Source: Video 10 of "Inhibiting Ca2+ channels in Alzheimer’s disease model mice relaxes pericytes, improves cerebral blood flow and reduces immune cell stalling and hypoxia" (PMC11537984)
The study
The authors use two-photon imaging and blood flow measurements in living mice to ask how calcium channels affect pericytes (contractile cells on capillaries), capillary diameter and blood flow. The model is the APP NL-G-F knock-in mouse, which overproduces amyloid β.

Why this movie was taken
It compares APP NL-G-F mice given nimodipine, a blocker of L-type calcium channels that enters the brain, or only its vehicle (DMSO), in the drinking water for 1.5 months from 2-3 months of age. Capillaries in the upper cortex are filmed in vivo. Green is FITC-dextran (70 kDa), a dye in the blood plasma; blood cells exclude it and appear dark. AV means ascending venule; branch order is counted from it. The movie contains more than one clip; the first and last frames show different vessels, and neither names the treatment. The printed clock reads 0.0 s in the first frame and 59.0 s in the last, and probably restarts for each clip. Scale bars 10 µm.

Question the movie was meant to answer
How does blood move through these capillaries over about a minute, and does it differ between treatments?

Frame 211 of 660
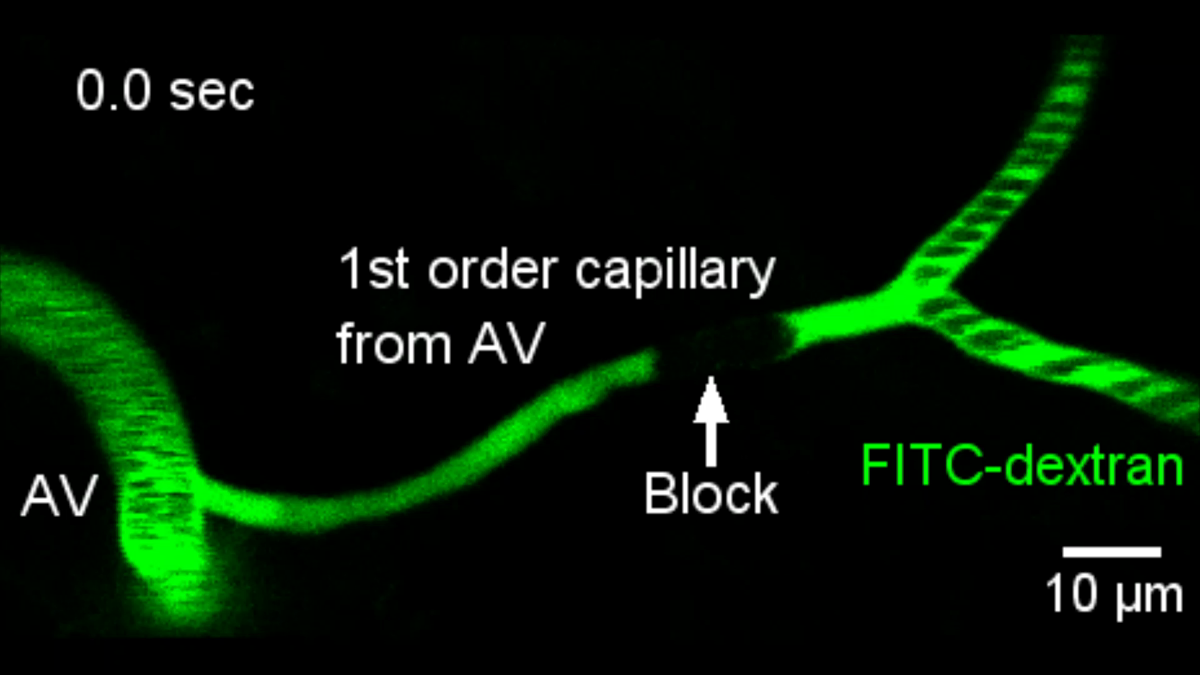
A capillary bed in the upper cortex of an AD mouse given only vehicle for 1.5 months, as its title states, is draining toward an ascending venule, and its last segment appears plugged. Normally, red cells pass nearly single file through the upstream branches, merge into this first-order capillary and empty into the venule. Pericytes on the capillary wall, unlabelled here, can narrow the lumen by a calcium-dependent contraction. The experiment asks whether blocking L-type calcium channels relaxes them enough to keep cells from lodging in APP NL-G-F mice; this vessel is the untreated side of that comparison.

At the labelled block, something excludes FITC-dextran across the whole lumen for roughly 14 µm. It is probably a leukocyte squeezed lengthwise, or a few packed red cells. In another recording from this study, labelled neutrophils stretched to about 10–19 µm in a capillary beside an ascending venule, so one cell could be enough, but the dye cannot tell. The plug sits where the dye-filled lumen narrows from about 3.6 µm on the junction side to 2.4–2.8 µm toward the venule, a place where a stiff cell might lodge. Plasma on both sides of it lacks red-cell shadows, as expected if nothing is getting through. The dextran is dimmer along much of the downstream stretch and brighter at the venule mouth, perhaps because stagnant dye bleaches and venular plasma refreshes the end, though focal depth could contribute.

The two upstream branches and the venule carry streaked shadows, which red cells make when they move during the scan. Blood therefore probably enters the junction by one branch and leaves by the other. One frame cannot show direction or how long the block lasts.

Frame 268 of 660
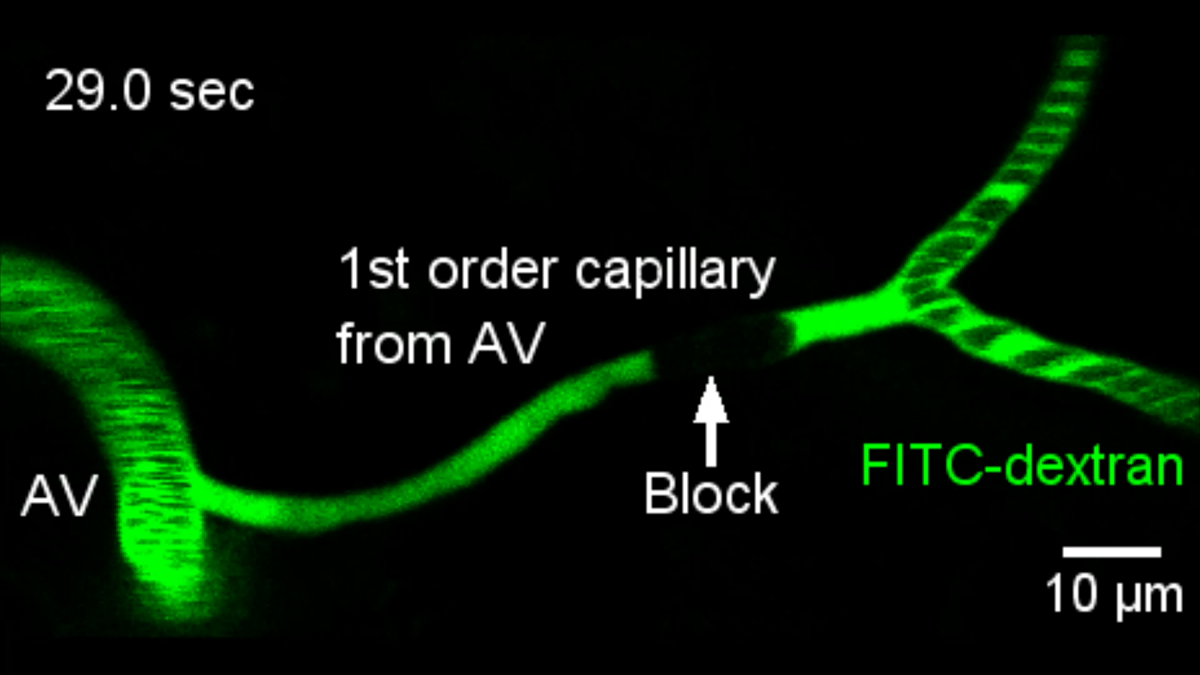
The capillary stays blocked for the whole 29 s, while blood keeps moving past its entrance. The plug's two ends stay within about 0.4 µm of their starting places in every image, so the pressure drop toward the venule, presumably present, is not enough to push it through. A stiff or adherent leukocyte, packed red cells, or a pericyte-narrowed lumen could each hold it there; unlabelled cells and walls leave this open.

Red-cell shadows in both upstream branches rearrange from one second to the next, and several lie right at the corner between them, while the stump leading to the plug holds only clear plasma. This strengthens the view that cells turn from one branch into the other, bypassing a dead end, though images one second apart are too sparse to follow single cells and give their direction. The venule also keeps carrying streaked shadows, so other tributaries probably supply it.

Downstream plasma dims no further, so the gradient is either a bleaching–exchange balance or simply focal depth.

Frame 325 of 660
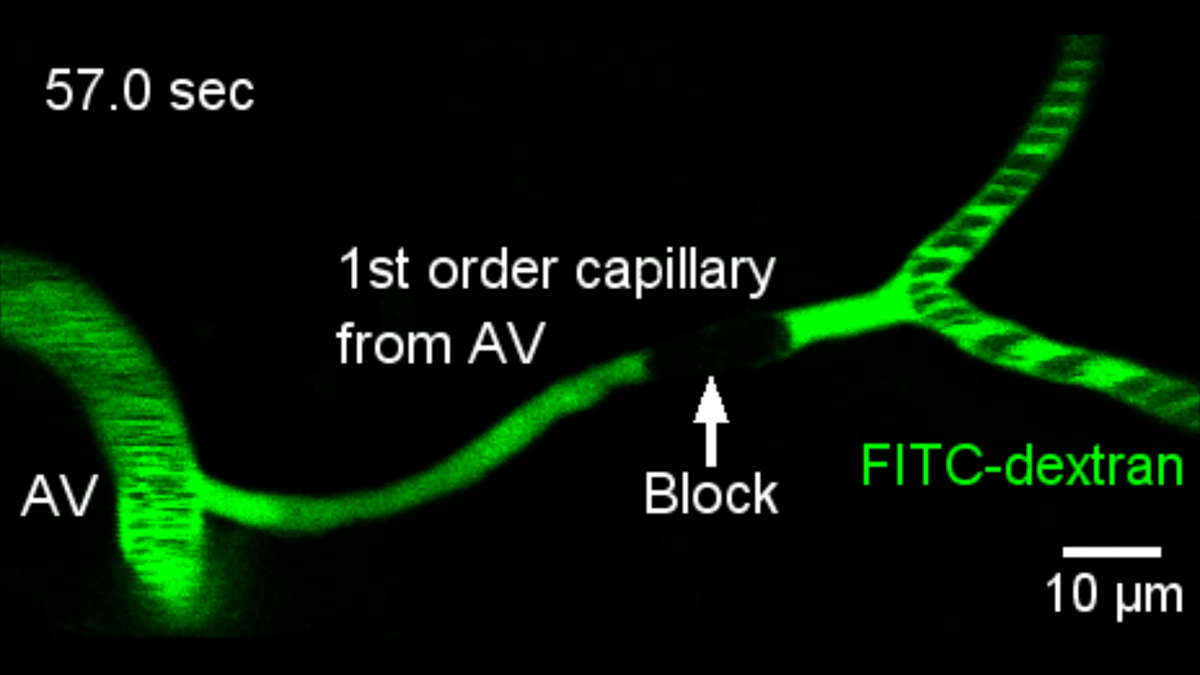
The first-order capillary remains shut to 57 s, so this is a sustained stall rather than a cell pausing briefly before squeezing through. The plug is not perfectly rigid: around 34 s its venule-facing end steps about 0.5 µm toward the venule, reaching roughly 0.8 µm by 39 s and then holding, while the other end moves at most 0.5 µm. It has probably settled or stretched slightly under pressure without breaking free, although a small focal change could look similar. The dye-filled lumen on either side neither widens nor narrows visibly, so no pericyte relaxation large enough to free it is evident. In APP/PS1 mice, stalled cortical capillaries were obstructed by neutrophils (PMC11710454), which makes a leukocyte plausible here, but nothing in this clip identifies the cell.

Red-cell shadows keep changing in the two upstream branches and repeatedly occupy the bend between them, yet none enters the stump in any image. That fits red cells following the flow at a junction, with almost none drawn into a branch that has no through-flow. Tissue beside the stalled segment has probably lost its local red-cell oxygen supply; in mouse cortex, stalls rapidly lowered oxygen inside the capillary (PMC12340613). The venule's continuing streaks suggest that drainage there is still maintained by other tributaries.

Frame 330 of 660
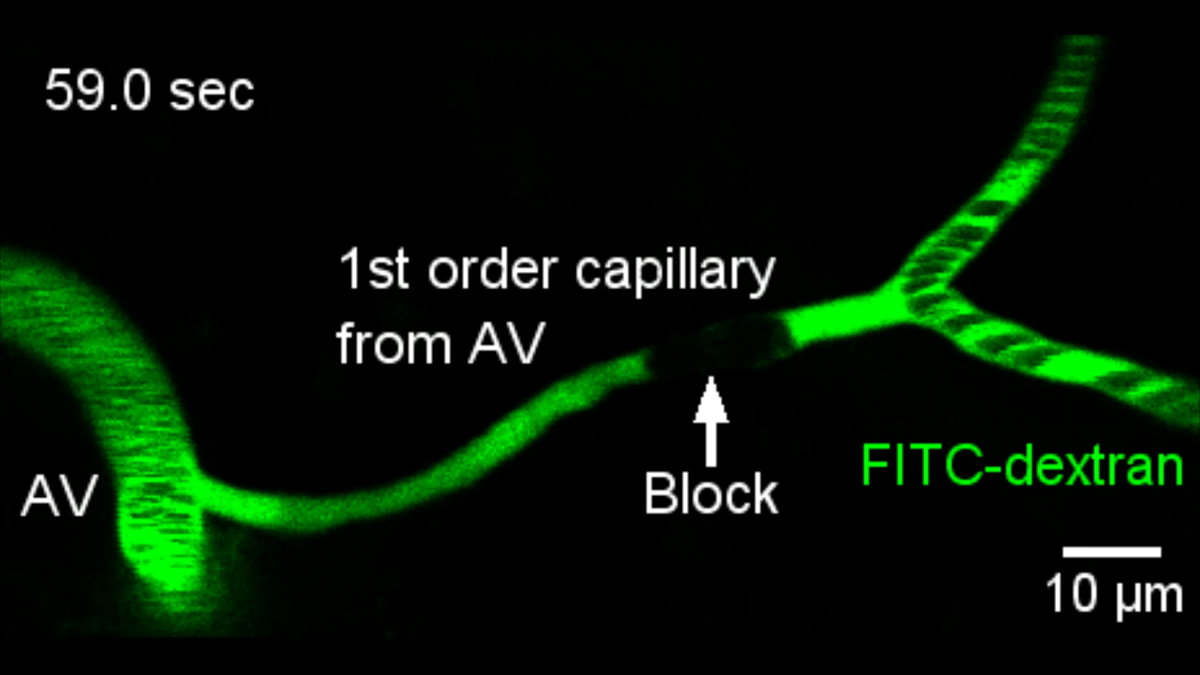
The block outlasts this recording: at 59 s, about the full minute the clip covers, the plug still fills the first-order capillary of the vehicle-treated mouse. Nothing was released in these last two seconds, and the lumen beside the plug has not visibly changed width. How long the stall began before filming or lasts after it is unknown, and the cell type and cause stay unresolved.

Around this fixed plug, red cells redistribute within a second. Their trains and the clear plasma gaps between them occupy different places in both upstream branches at 57, 58 and 59 s, so the cell supply there is uneven but continuing. Shadows again line the bend while the stump holds only plasma, consistent with the bypass. The stump's dextran stays bright, perhaps because the flowing junction refreshes it, whereas plasma beyond the plug stays dimmer.

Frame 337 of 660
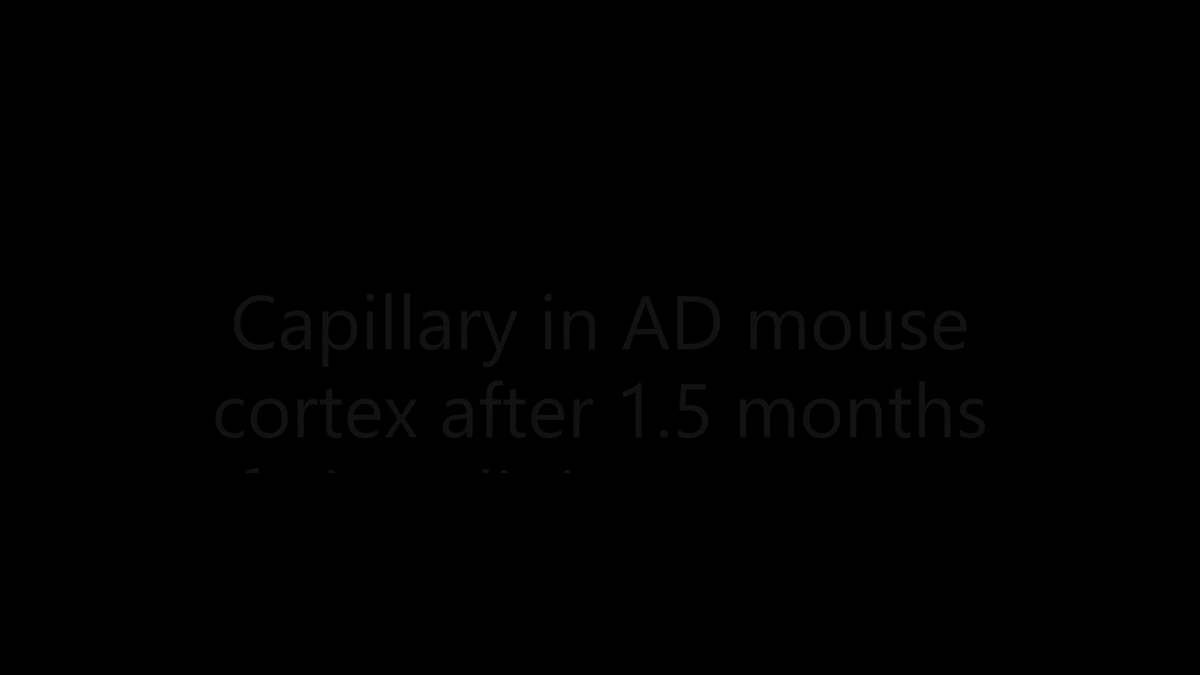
No blood flow is visible here: the stalled capillary's recording has ended, and a title introduces a capillary in AD mouse cortex after 1.5 months of a treatment. The name is cut off, but the visible letter tops fit "nimodipine", which would make it the treated counterpart of the blocked vessel, whose own title named vehicle. That vessel's plug was never seen to clear.

If L-type channel calcium entry keeps pericytes contracted, chronic nimodipine should relax them, widen the lumen and let blood cells deform through more easily. Red-cell shadows that keep moving through the next capillary would fit this, but would not prove it. One vessel per treatment cannot show how often stalls occur, and nimodipine also acts on arteriolar smooth muscle, which changes the pressure driving cells along. The direction of that effect is not obvious: in healthy mice, an acute systemic dose slowed capillary blood cells and caused brief stalls (PMC12491807).

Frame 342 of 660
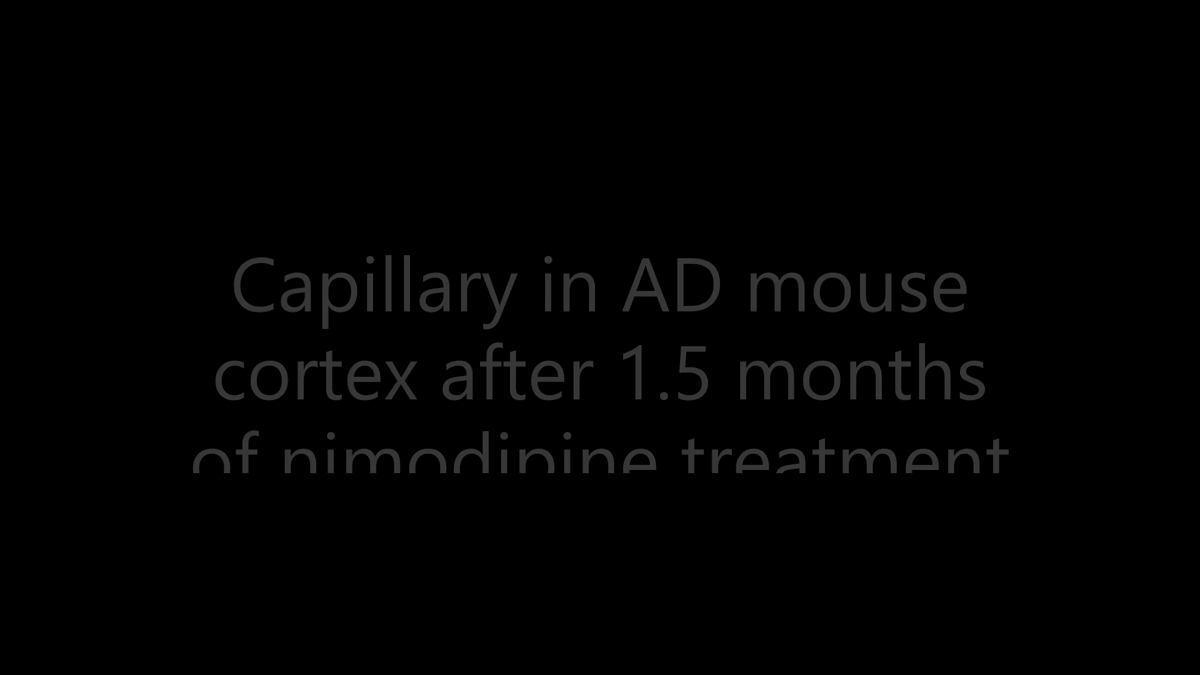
No vessel is in view, so nothing new can be said about flow, but the title now reads "nimodipine treatment". This confirms that the next capillary belongs to an AD mouse whose L-type calcium channels were exposed to the blocker for 1.5 months. The capillary that stayed plugged was titled as vehicle-treated, so the two clips form the intended comparison.

Because the drug was given for weeks, the next clip will show a vessel in an already treated state, not pericytes relaxing as the drug arrives. Any benefit should therefore appear as a steady condition, with red cells passing through the segment next to the venule that was blocked before. Flow there could reflect less pericyte tone, but also fewer adherent leukocytes or simply the choice of vessel, since many capillaries flow normally even in untreated AD mice.

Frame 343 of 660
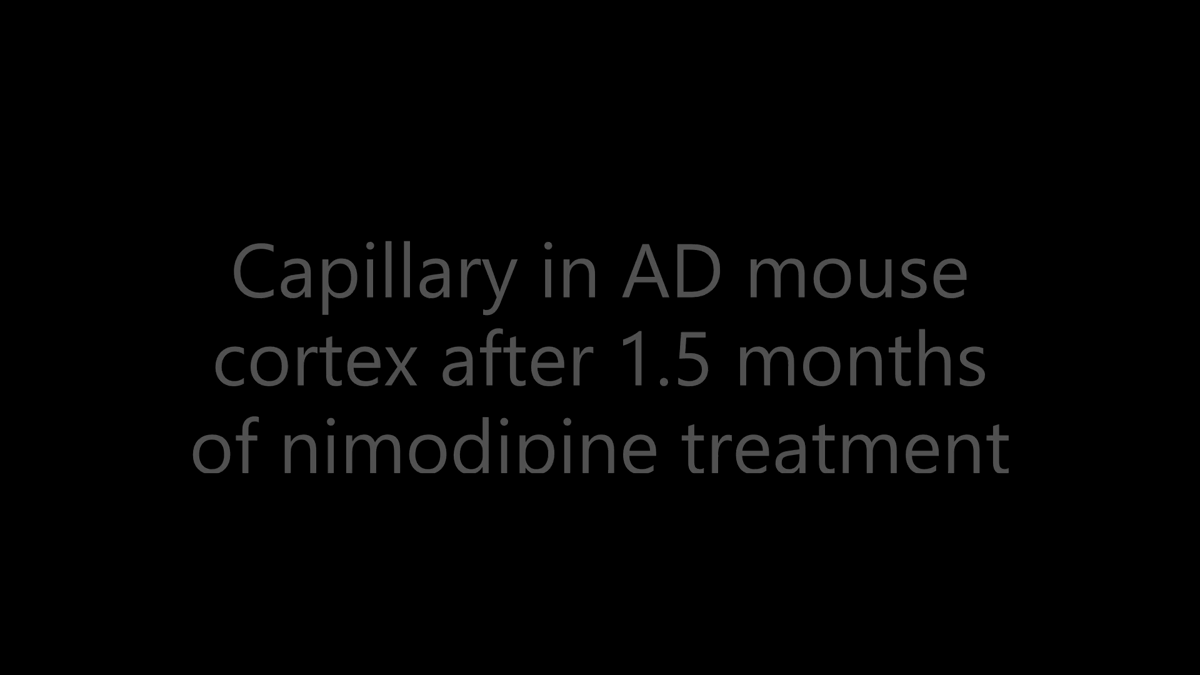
No blood vessel is in view yet: the nimodipine title has only become easier to read, so the system gives no new evidence about flow, capillary width or pericyte tone. The treatments of both capillaries are settled by their titles, vehicle for the plugged one and nimodipine for the next.

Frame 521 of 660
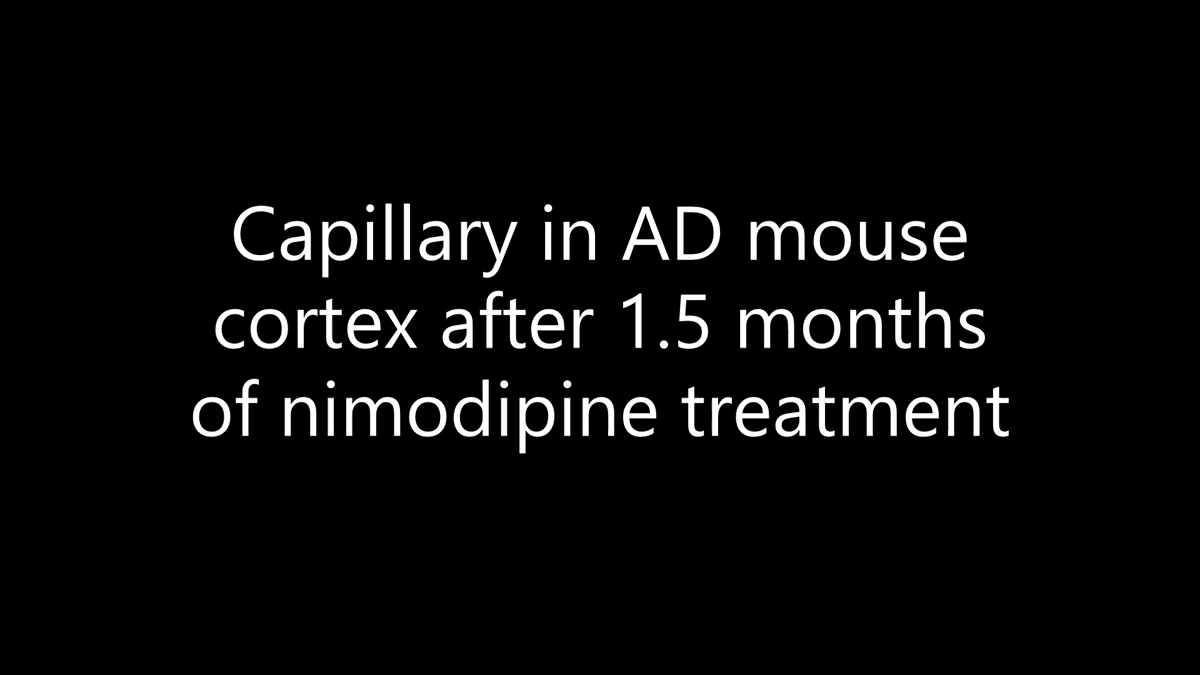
The treated capillary has still not come into view. There is only the nimodipine title, now fully legible, so nothing new is shown about red-cell passage, lumen width or pericyte tone. This pause is part of the presentation and is not time passing in the animal, so it says nothing about how long the earlier plug in the vehicle-treated mouse lasted or whether it cleared.

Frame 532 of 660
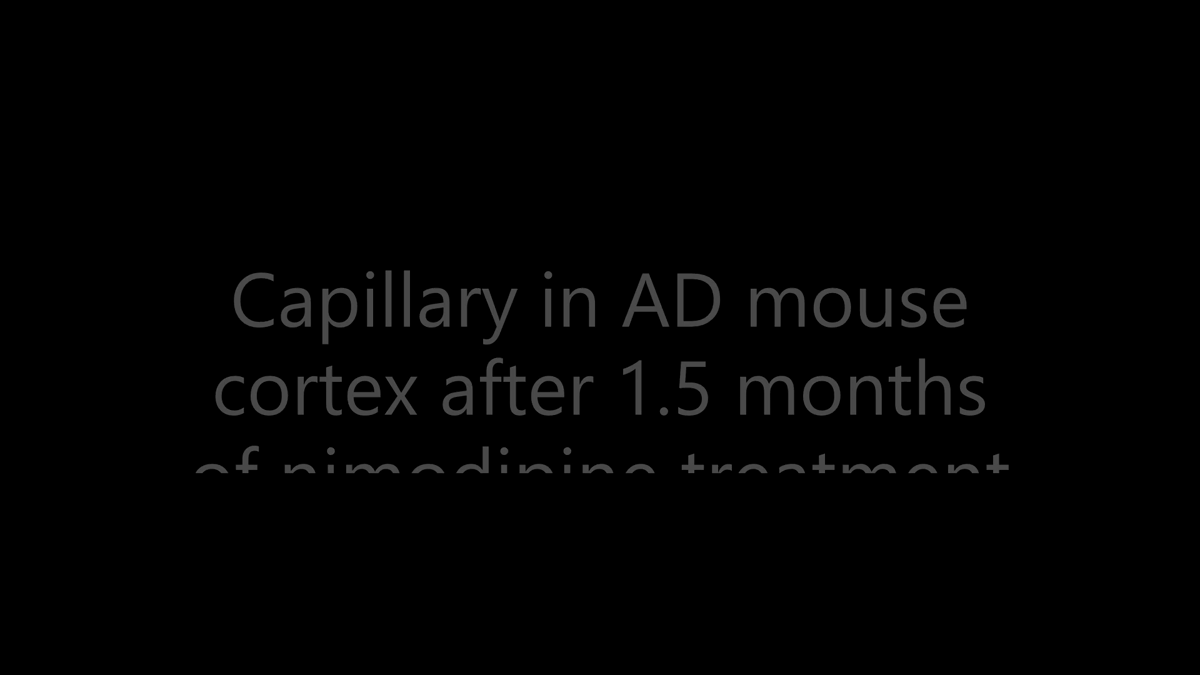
No capillary is in view yet: the nimodipine title is only fading out, so the treated vessel's flow, lumen width and pericyte tone remain unseen. The fade carries no biological time.

When the recording begins, the telling sign will be whether red-cell shadows in the segment next to the venule change position from sample to sample, since a dye-filled lumen alone does not prove flow: the stump beside the vehicle mouse's plug was also filled with dextran.

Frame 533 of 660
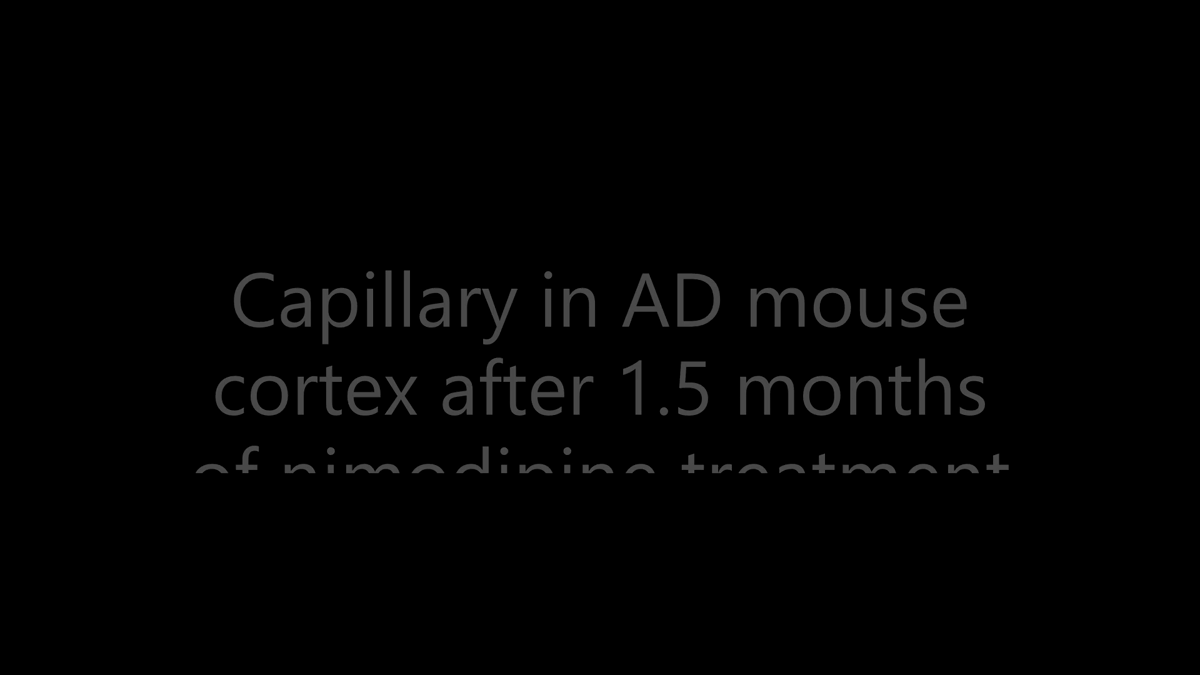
The treated capillary is still out of view. The nimodipine title is still fading, so this interval shows nothing about red-cell passage, lumen width or pericyte tone, and no time has passed in the animal.

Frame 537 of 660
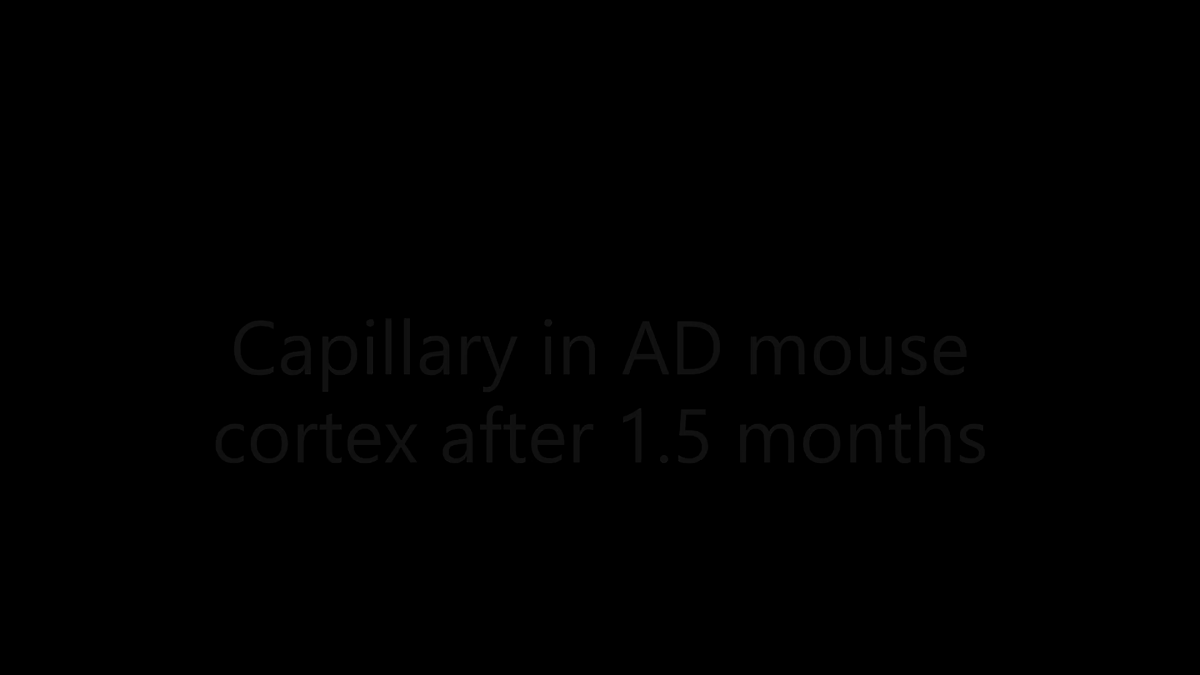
The nimodipine-treated capillary is still not in view. The title has almost faded away, so this interval shows nothing about red-cell passage, lumen width or pericyte tone, and no time has passed in the animal.

